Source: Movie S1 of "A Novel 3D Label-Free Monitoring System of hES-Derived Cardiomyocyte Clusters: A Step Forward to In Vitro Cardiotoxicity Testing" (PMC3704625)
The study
The authors build a silicon-based microcavity array chip for electrical recording from three-dimensional clusters of cardiomyocytes derived from human embryonic stem cells (line SA002), intended for testing drugs for heart toxicity. Clusters average about 400 µm in diameter. The chip has 15 square cavities, 200-400 µm wide, each with a gold electrode on every one of its four walls and a suction hole in the bottom.

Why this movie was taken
In most experiments clusters were placed into cavities by pipette; this movie was made to show a self-developed hydrodynamic positioning system that uses the suction hole. It is a single greyscale microscope view of the chip, with no fluorescent marker and no drug treatment mentioned. The dark square is a cavity and the bright bands are the conducting paths leading to it. The size of this cavity, the frame interval and the scale are not stated.

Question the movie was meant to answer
How does a cluster behave relative to the cavity when the hydrodynamic positioning system is used?

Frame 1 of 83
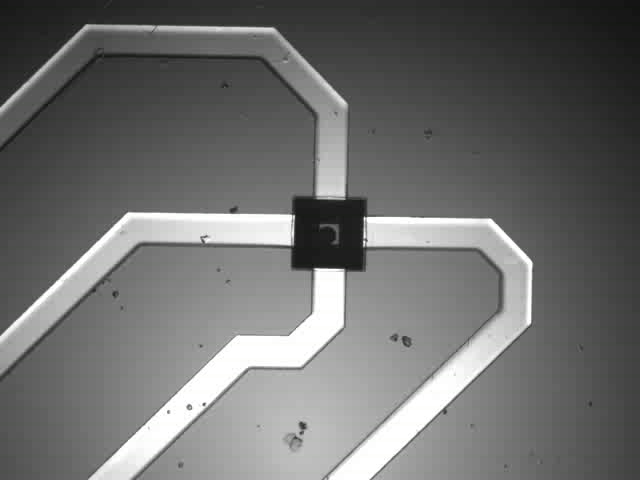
The living part of this system is a cluster of cardiomyocytes derived from human embryonic stem cells, a ball of tissue averaging about 400 µm across. In such clusters, pacemaker-like cells typically depolarise spontaneously, and gap junctions carry the action potential from cell to cell so that the tissue contracts together. The currents crossing the membranes shift the voltage in the surrounding fluid, and an electrode picks up that field potential better the closer the cells lie to it. A drug that blocks cardiac ion channels would alter the signal's shape or rhythm, which is the basis of the toxicity test. The cavity therefore has to hold the cluster against the gold electrodes on its four walls, and this movie asks whether flow drawn through the hole in the floor can carry a cluster there without handling it by pipette.

At the start, no cluster is in view. The cavity appears unoccupied, with four conducting paths meeting its walls and a small lighter patch on its floor holding a dark round shape, probably the suction opening. The scattered specks are far smaller than the cavity and may be debris or shed cells. Nothing here yet shows beating, or whether suction is on.

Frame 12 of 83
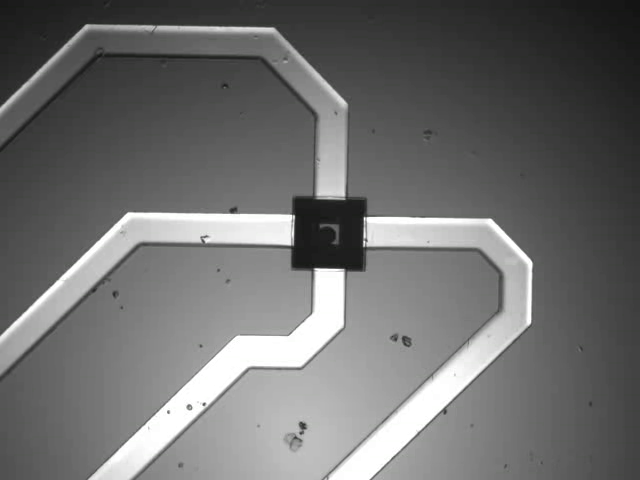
No cardiomyocyte cluster has reached the cavity or entered view by frame 12, so the tissue has not yet responded to the positioning system. The cavity floor, with its round dark shape, looks the same throughout, which fits a fixed opening better than living tissue: a beating cluster would probably deform rhythmically, although a quiescent one would not.

The specks around the cavity, including the pair of small bodies nearest it, also hold their places. They therefore give no sign of fluid being drawn toward the hole, but they cannot rule it out. Specks stuck to the chip would stay put in a gentle flow, and fluid moves slowest right at a surface. A free cluster hundreds of micrometres across would reach up into faster fluid and feel more drag, so its arrival would be a better test of the suction than these specks are.

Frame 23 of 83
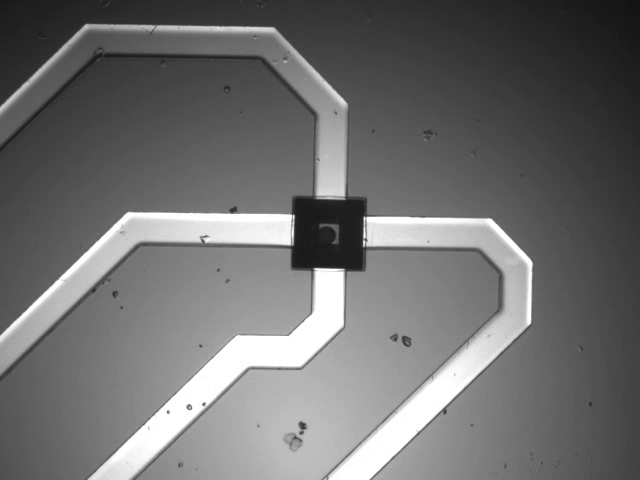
The first sign of fluid movement appears in this interval, although the cardiomyocyte cluster is still missing from view and neither its transport nor its beating can be judged yet. One small particle between two neighbouring conducting paths, still until about frame 17, begins to creep toward the cavity from about frame 18. It has travelled only about half its own width by frame 23, but the steps all run the same way and lengthen, which jitter would not do. Weak drag from fluid starting to move toward the suction hole would explain this better than cell crawling, though one particle is thin evidence for the cause.

The other specks near the cavity and along the paths stay in place, so they have probably settled or stuck to the chip and cannot report a gentle flow. The round shape on the cavity floor also keeps its place and size, as expected of a fixed opening rather than of living tissue arriving or contracting.

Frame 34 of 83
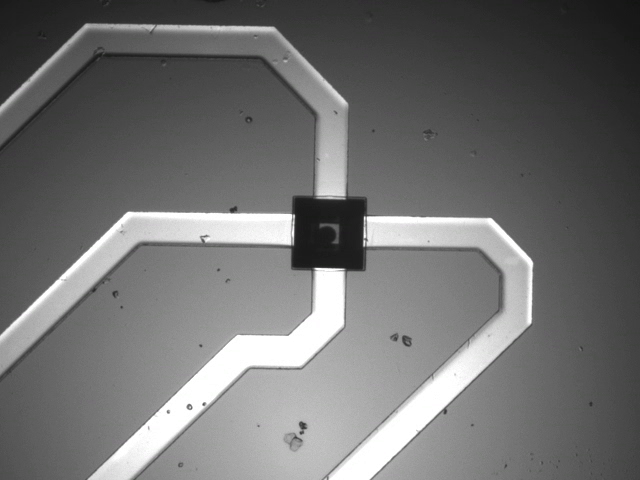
Fluid is now probably being drawn toward the cavity, and the cardiomyocyte cluster may be starting to respond: in frame 34 a thin dark sliver, probably its leading edge, just reaches the border of view. The small particle, perhaps a shed cell or debris, heads almost straight for the cavity and passes a speck that stays put, continuing the creep that began around frame 18.

The particle also speeds up, its steps growing about ninefold between frames 23 and 34 while it closes only about a fifth of its distance. Flow converging on a sink quickens near the hole, but a steady flow would probably not quicken this much over so short an approach. Strengthening suction, or the particle's rise off the surface into faster fluid, probably contributes.

Because the other specks nearby stay in place, they are probably attached to the chip. This makes their earlier stillness weak evidence against suction. Passive drag, rather than cell crawling, best explains the straight path, and the same drag could carry a free cluster. One particle is still limited evidence.

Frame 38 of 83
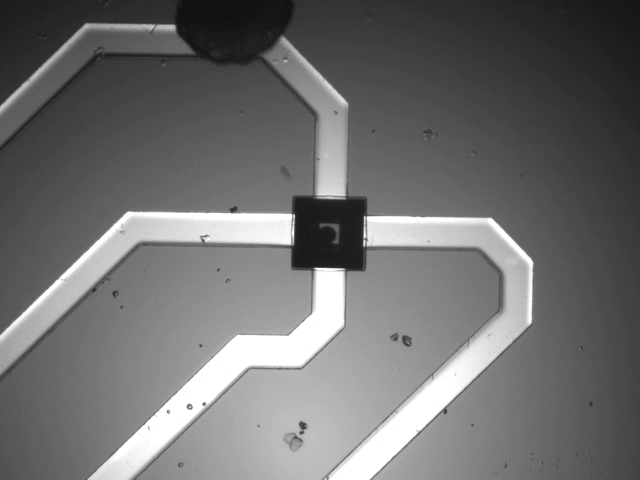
The cardiomyocyte cluster is now clearly coming into view and is being carried toward the cavity, probably by drag from fluid drawn into the suction hole. The sliver seen at frame 34 proves to be its leading edge, which advances in lengthening steps to frame 37 while its path bends slightly toward the cavity. Travel this directed and quick fits passive transport of the whole tissue rather than cell migration. The cluster looks nearly opaque, as expected if many cell layers block the light, and its visible outline stays rounded, so its cells remain cohesive under the flow.

The small particle strengthens the case for suction: it roughly halves its distance to the cavity, with steps that keep lengthening, and is smeared along its path by frame 38. Between frames 36 and 37 the cluster moves about twice as far as this particle although it lies more than twice as far from the hole. It may reach up into faster fluid, or be pushed from behind as well. It then slows at frame 38 while the particle keeps accelerating, so contact with the chip is a likelier brake than failing suction.

The cluster is about one and a half times as wide as the cavity, so it may have to deform or lodge at the rim. Beating cannot yet be judged with part of it out of view.

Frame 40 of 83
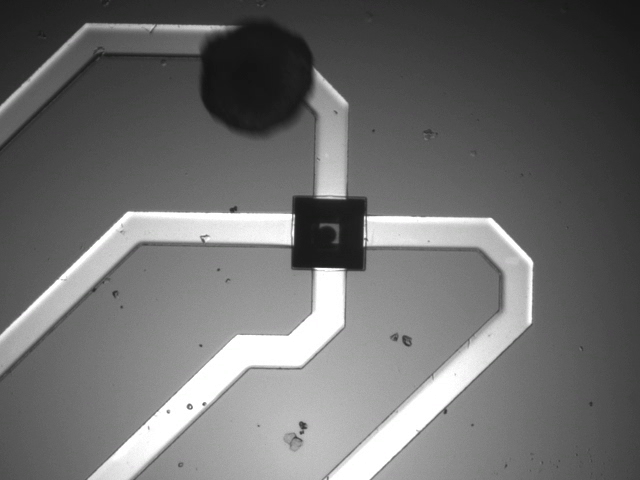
The cardiomyocyte cluster is now fully in view and is being carried toward the cavity faster, closing roughly a third of its remaining distance in two frames. Its second step is clearly longer than its first, reversing the slowdown at frame 38. Viscous drag makes suspended tissue follow the local fluid closely, so this gain probably reflects entry into faster converging flow, although stronger suction or release from friction with the chip could also contribute. At a similar distance from the hole the small particle had moved at only about a twentieth of this speed around frame 27, so the tissue is riding faster fluid, the flow has strengthened, or both. The last step points somewhat to one side of the cavity, so the approach is not perfectly direct.

The tissue remains a cohesive, nearly round ball, presumably held together by cell-cell junctions and matrix, with no obvious stretching or shedding. The lobes around its margin do not keep their places from frame 38 to 40, so the cluster is probably rolling or turning as it travels. Motion and changes in focal height soften its edge, so contraction cannot be inferred.

The small particle is gone by frame 39, consistent with capture by the cavity, but its entry was not seen. The full outline confirms that the cluster is about one and a half cavity widths across.

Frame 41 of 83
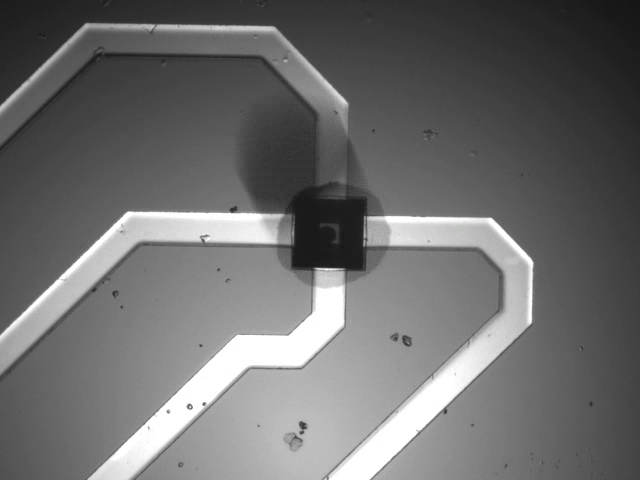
The cardiomyocyte cluster has been pulled onto the mouth of the cavity, covering its whole remaining distance within one frame, its largest step so far. It leaves a streak along its path that ends in a sharper rounded outline over the cavity. It therefore probably moved and then stopped, or nearly stopped, within this exposure. The tissue looks see-through only because it was in each place for part of that time; it has not thinned.

This final surge fits flow converging steeply on the suction hole, and the abrupt halt fits contact with the rim. The flow also appears to have corrected the sideways heading, since the outline is almost centred on the cavity.

The outline is still about one and a half cavity widths across and nearly round, so the cells have stayed together without obvious squeezing. The cluster overhangs the rim on every side, probably resting on top and obstructing the flow. Neither entry nor contact with the wall electrodes is shown yet.

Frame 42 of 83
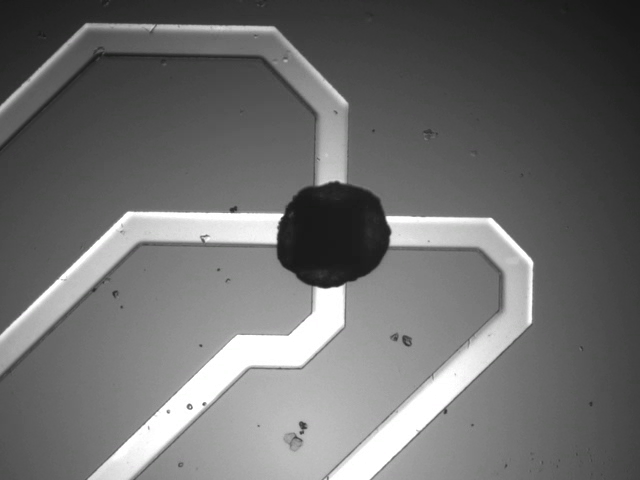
The cardiomyocyte cluster has come to rest over the cavity. Its streak is gone, and its now opaque body fills the same outline that was faint at frame 41, which supports the earlier reading of a very fast arrival and an abrupt stop. The tissue is probably held by suction pressing it against the rim, since its bulk blocks the flow that carried it.

The cluster keeps its width and cohesion, so its junctions and matrix withstood the surge without visible tearing or shedding. Its crisp, knobbly margin probably shows surface cells or small lobes. A little light from the conducting paths passes through the overhanging margin, while the tissue over the cavity stays black, so the cluster still covers the rim on all sides.

A rounded cluster on a narrower opening would dip a cap of tissue inside, where the electrodes lie, but this view from above cannot show depth or electrode contact. Beating cannot be judged from one stationary frame.

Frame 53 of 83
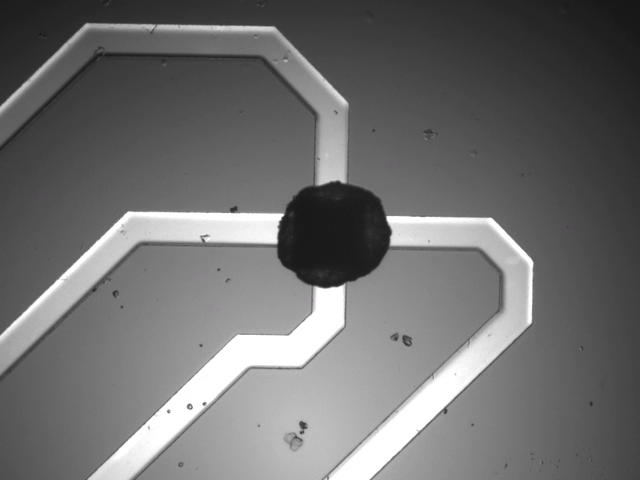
The cardiomyocyte cluster stays seated over the cavity through frame 53, with no rebound or rotation. Any slow shift against the chip stays below about half a percent of the cluster's width, so the tissue is at most settling very slightly. This stability fits tissue held against the rim, by continuing suction or simply by its weight and fit. The frames cannot tell these apart, because the specks left nearby appear stuck to the chip and do not report flow.

The tissue also keeps its width and its overhang on every side, so it is not visibly being drawn deeper. In an aspiration chip, other cell spheroids blocked the flow on seating and kept their shape at low pressure, then crept into the opening when the pressure was raised [PMC10045894]. Here the pull is probably too weak or the time too short for such flow, although a small bulge into the cavity would be hidden from above.

No rhythmic movement of the margin is evident. In the study's companion movie, a non-adhered cluster placed in a cavity beats regularly, so positioning need not abolish contraction. This cluster may be quiescent, but weak beats, or brief ones falling between frames, could be missed, and electrical activity is not visible here.

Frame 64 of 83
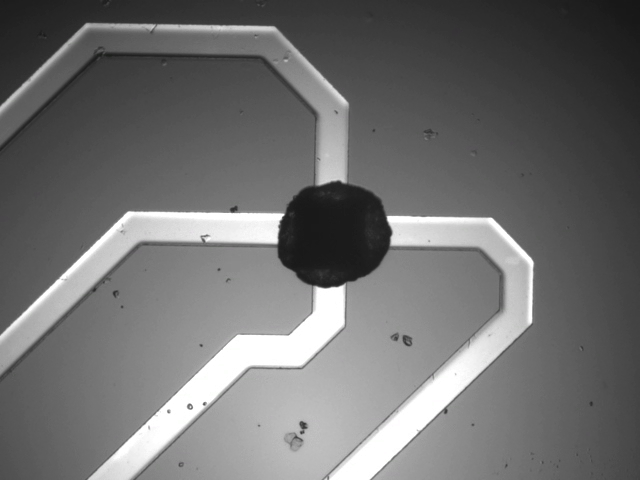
The cardiomyocyte cluster remains seated over the cavity through frame 64, with no visible change in its position, orientation or width beyond the jitter between frames. Its surface bumps keep their places around the margin, so the tissue is neither rolling on the rim nor visibly spreading or rounding up. The hold is therefore steady for about twice as long as at the last note, but whether suction or simply weight and fit maintains it is still unresolved.

The continued absence of creep fits a cohesive tissue that bears the load elastically, although a weak or stopped pull would look the same. Firm attachment to the chip is probably not needed to explain the stability, since cells usually take minutes to hours to build strong adhesions, and the elapsed time here is unknown. The margin still shows no rhythmic shortening, which leaves beating undetermined.

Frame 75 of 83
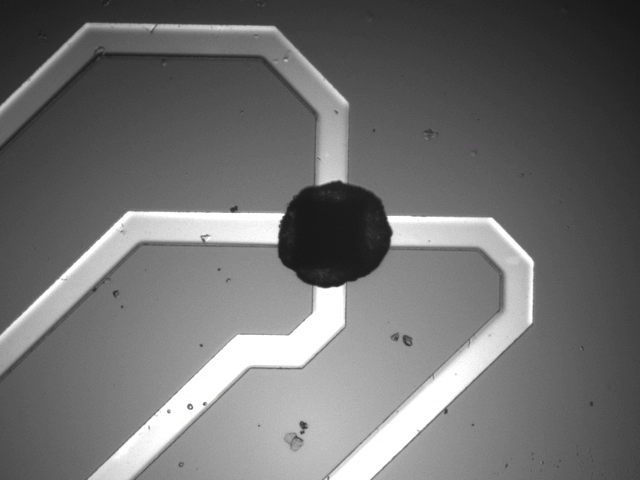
The cardiomyocyte cluster did not visibly change between frames 64 and 75. It stays seated over the cavity with the same outline, and its surface bumps hold their places around the margin. The faint patches where light from the four conducting paths passes through the overhanging tissue also keep their extent. The cluster has therefore not visibly slipped to one side or drawn more of its rim inward, which fits a balance between whatever holds it down and the support of the rim. No cells are seen detaching, so any continuing suction is not visibly pulling the tissue apart.

The longer hold makes slow creep into the cavity less likely on this timescale, but a small hidden bulge is still possible. Coordinated beating strong enough to move the margin is not seen either, although the unknown frame interval and the pressing of the tissue against the rim could both mask weak contractions.

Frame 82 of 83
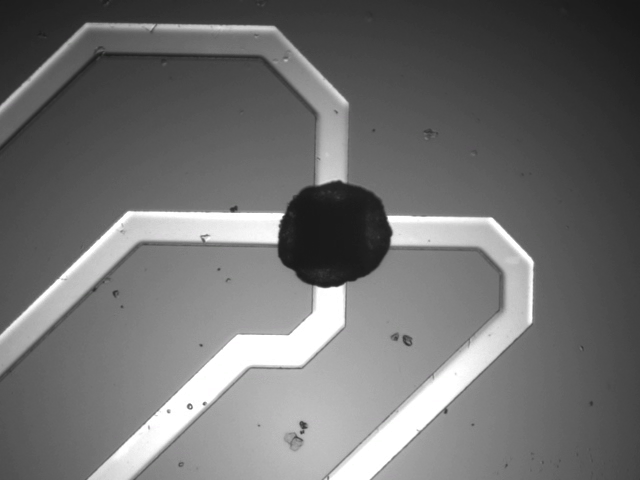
The cardiomyocyte cluster remains as it settled, seated over the cavity with no visible change since frame 75. Its width, surface bumps and overhang on all four sides persist, and no cells are seen leaving it. Since settling, the tissue has shifted sideways against the chip by less than one percent of its width, too little to show slipping or entry.

Capture took only about seven frames from the cluster's first appearance, whereas the hold has now lasted about forty. Fast transport followed by a long, steady rest fits tissue that moves passively with the converging flow and then bears its load on the rim without visible yielding. For the movie's question, the positioning system therefore appears able to bring a free cluster to the cavity and centre it there, although one cluster cannot show how reliably.

The overhang suggests that this cluster is too wide to sink in fully without deforming. How much of its surface meets the wall electrodes, and whether its cells still beat and conduct normally, would need electrical recording to establish.

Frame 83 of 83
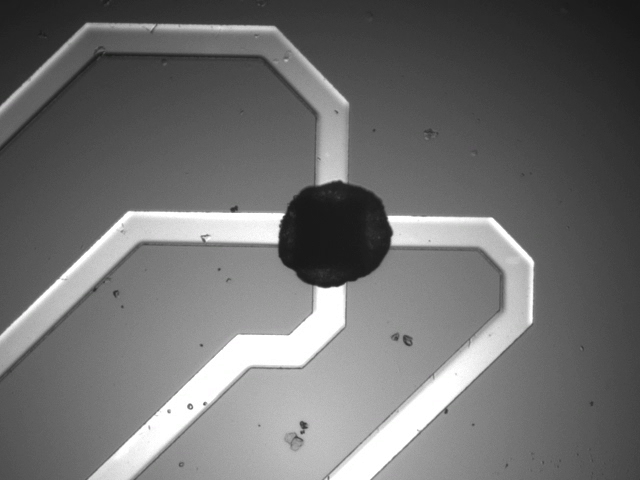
The cardiomyocyte cluster does not visibly change in this last frame. It stays seated over the cavity with the same outline, surface bumps and overhang, and neither the tissue nor the specks nearby move relative to the chip. The recording therefore ends with the tissue still at rest and no sign of slipping, creep or shedding.

A single further frame adds little about beating: the margin shows no shortening, but one interval could easily miss a brief contraction. It also cannot show whether suction is still on or whether weight and fit now hold the tissue. Releasing the suction, or reversing the flow, while watching for the cluster to lift or shift would help separate these possibilities.

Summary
Cardiomyocytes in the cluster are held together, presumably by junctions and matrix, so fluid drag can move the tissue as one body. The chip needs this tissue close to its wall electrodes to record field potentials. No frame interval is given, so times are frame numbers. Through frame 33 no cluster is in view, but a small loose particle drifts toward the cavity from about frame 18 and speeds up, the first sign of flow. The cluster's edge appears at frame 34. The cluster is fully in view by frame 40, probably rolling as it travels, and covers its remaining distance within frame 41, leaving a streak that ends in a rounded outline over the cavity. This passive acceleration fits flow converging on the suction hole, probably strengthening with time. By frame 42 the cluster rests over the opening, about one and a half cavity widths across and overhanging every side. It stays there through frame 83, shifting by less than one percent of its width, without visible shedding or beating. Suction, or weight and fit, could maintain this hold.

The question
The movie answers the question partly. The cluster is drawn to the cavity, accelerates close to it, stops almost centred over it (frames 34-42) and remains there to frame 83. The surge and centred stop at frame 41 are the strongest evidence for suction. However, the particle and cluster approach from the same side, and between frames 36 and 37 the cluster outpaces the particle although it is much farther from the hole. It may ride faster fluid above the surface, but a push from that side could also have contributed, and no suction-off control is shown. Positioning over the cavity is therefore clear. Entry is not: the overhang shows that the cluster did not sink in fully, and a cap of tissue inside would be hidden. Electrode contact, electrical function and reliability across clusters remain unanswered.

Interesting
First, the cluster keeps its outline and surface bumps from frame 42 to frame 83, with no visible shedding after its abrupt stop. Its junctions and matrix probably bear the load elastically, or the pull is simply too weak to deform it; other spheroids kept their shape at low aspiration pressure and crept in only when it was raised [PMC10045894]. I am confident of the stable outline, less so of the cause. Stepped suction with side-view imaging, with and without disrupting cadherins, would test this.

Second, no rhythmic movement of the margin is seen, although a non-adhered cluster in a cavity beats regularly in the companion movie. The cells may be quiescent, perhaps temporarily: in other work, 20 of 55 clusters from human embryonic stem cells beat in episodes separated by pauses of at least four seconds [PMC4700458]. Beats may also be weak, restrained by the rim or missed between frames. My confidence in true quiescence is low. Fast imaging or calcium recording before, during and after capture would separate these.

Third, the tissue overhangs on all sides, so it may plug the cavity and limit exchange around its underside. Nutrients or a test drug could then reach those cells more slowly. This is a guess, since leakage at the rim is unknown. A fluorescent tracer and oxygen sensing inside the cavity could test it.

